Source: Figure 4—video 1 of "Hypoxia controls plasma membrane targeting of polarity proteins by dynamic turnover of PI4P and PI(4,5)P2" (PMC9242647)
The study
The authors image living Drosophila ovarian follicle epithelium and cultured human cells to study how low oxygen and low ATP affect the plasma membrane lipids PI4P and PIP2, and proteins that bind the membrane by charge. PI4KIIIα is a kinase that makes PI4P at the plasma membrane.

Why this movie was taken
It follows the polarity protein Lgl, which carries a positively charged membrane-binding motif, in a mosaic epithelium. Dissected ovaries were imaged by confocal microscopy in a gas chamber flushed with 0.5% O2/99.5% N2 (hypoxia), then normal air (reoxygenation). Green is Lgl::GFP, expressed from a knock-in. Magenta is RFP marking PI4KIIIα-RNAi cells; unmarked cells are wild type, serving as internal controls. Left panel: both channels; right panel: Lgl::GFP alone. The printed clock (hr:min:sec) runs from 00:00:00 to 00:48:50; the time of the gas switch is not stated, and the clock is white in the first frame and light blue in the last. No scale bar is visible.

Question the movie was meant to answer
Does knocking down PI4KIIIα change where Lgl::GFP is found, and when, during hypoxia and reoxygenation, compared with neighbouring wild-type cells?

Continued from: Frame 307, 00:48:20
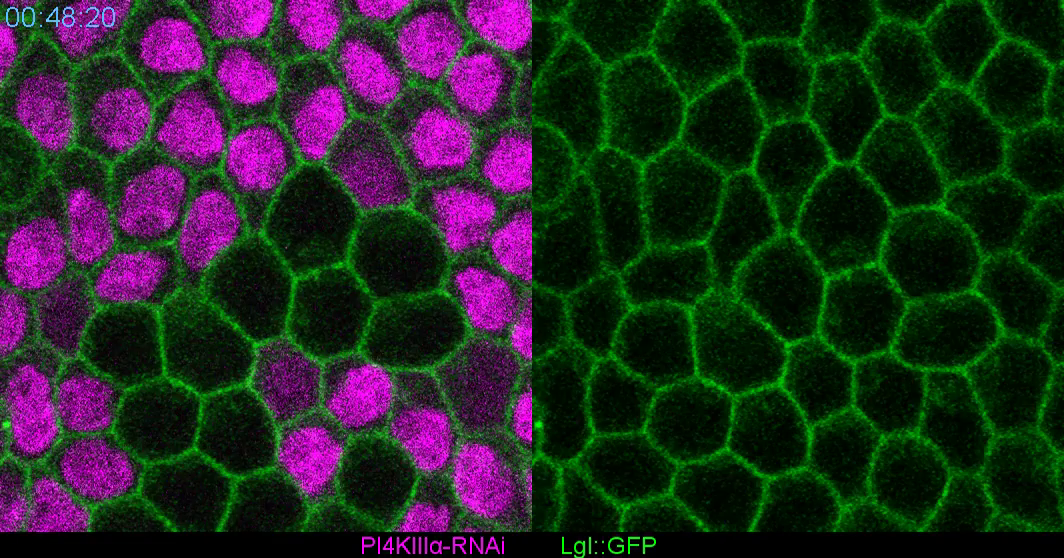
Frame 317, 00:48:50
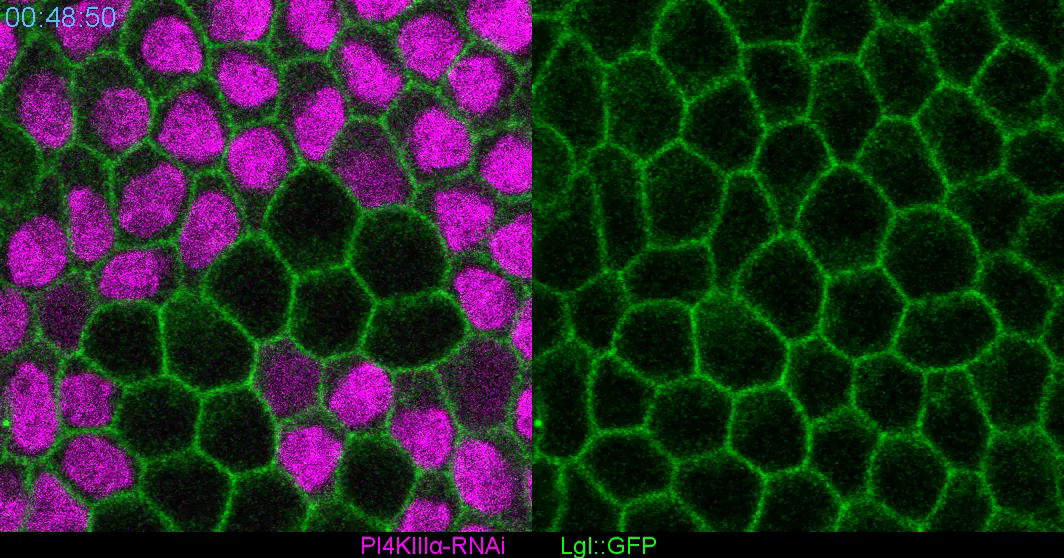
Neither genotype visibly changes over these last 30 seconds: wild-type and PI4KIIIα-RNAi cells keep continuous Lgl::GFP outlines and dim interiors, and no puncta reappear beyond the single persistent spot at the left edge. The membrane hold on Lgl is therefore stable on this timescale. RNAi borders stay softer than wild-type ones, at a little under 80% of their contrast, slightly short of their relation at the start, and the RNAi cells with dim RFP are unchanged.

Across the movie, PI4KIIIα knockdown changes mainly when Lgl moves, with little effect on its location at rest. RNAi cells released Lgl about twice as fast and recovered it about five minutes later, passing through transient puncta that wild-type cells did not show. The simplest explanation is that the kinase sets how long the membrane's PI4P/PIP2 charge lasts as ATP falls and how fast it refills. Residual kinase or other anionic lipids probably sustain the resting state. Lipids, ATP and aPKC activity were not measured here, so that mechanism remains an inference.

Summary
Follicle cells hold Lgl on the plasma membrane through its positively charged motif. From other work, this motif binds negatively charged lipids, including PI4P and PIP2, whose supply needs ATP and PI4KIIIα. At 00:00:00 both genotypes held Lgl at the membrane, RNAi borders slightly fainter. PI4KIIIα-RNAi borders began to weaken by 2–4 min, were half gone by about 5 min and nearly empty by 12–14 min. Wild-type borders weakened from 4–6 min, were half gone by 8–9 min and disappeared by about 28 min, leaving Lgl in the cytoplasm around dark nuclei.

The clock changed style, and sampling became faster, at 36:00, probably marking the switch to air. The Lgl::GFP haze first brightened in both genotypes, then wild-type cells reloaded Lgl between 37:00 and 38:20. RNAi cells gathered Lgl into puncta (38:40–40:20), then rebuilt borders from about 41:20, most by 44:20 and the slowest by 46:20, still strengthening afterwards. By 48:50 both genotypes resembled their starting pattern. The kinase probably sets how long the membrane charge lasts and how fast it refills, but lipids and ATP were not measured.

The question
Yes: knockdown mainly changes when Lgl moves. RNAi cells release Lgl about twice as fast (half lost by 5 against 8–9 min; empty by 12–14 against about 28 min). They recover it about five minutes later (half regained near 43:10 against 38:10), up to eight minutes for the slowest cells. Location differs most during recovery, when only RNAi cells show puncta (39:10). At rest, location is nearly the same, with softer RNAi borders (00:00:00, 48:50).

The movie answers the where and relative when clearly, because wild-type cells share the same gas and field. It answers only partly when measured against the gas, since switch times are unstated. It shows one mosaic and does not establish the lipid mechanism. A companion movie adds a caution: unperturbed cells lost Lgl by 16 min while a PI4P reporter still marked the membrane at 33 min, so PIP2 or total charge may matter more than PI4P alone.

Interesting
1. RNAi cells store Lgl in transient puncta during recovery. I am confident they are transient, but unsure what they are. In a companion movie of PI4KIIIα-RNAi mosaics, a PI4P reporter returns to internal puncta before RNAi borders recover, which favours endomembranes recharged by other PI4-kinases. Companion Lgl movies with rbo, ttc7 or PI4K-3KD knockdown show no comparable puncta in the frames sampled, so they are not a general feature of slow recovery. Image Lgl with PI4P, PIP2, Golgi and endosome markers, and test a charge-neutral Lgl.

2. RFP leaves RNAi nuclei from the first two minutes, before most Lgl is released, and returns after about 38 min. Failing nuclear import could explain this, with moderate confidence. Image the same RFP in control clones without RNAi, beside an ATP sensor and a separate import reporter.

3. Three RNAi cells regained nuclear RFP and then lost it again from about 40–41 min; a fourth never regained it. None rounded or divided, and Lgl borders recovered. In two of them, RFP across the imaged plane ended below its level in hypoxia, so RFP probably left the cell rather than only the nucleus. Leakage through damaged membranes, or passage to a connected neighbour, is possible, with low confidence; mitosis is unlikely. Image lamin, a chromatin marker, a membrane-integrity dye and a photoconvertible reporter, comparing RNAi and control clones in three dimensions.

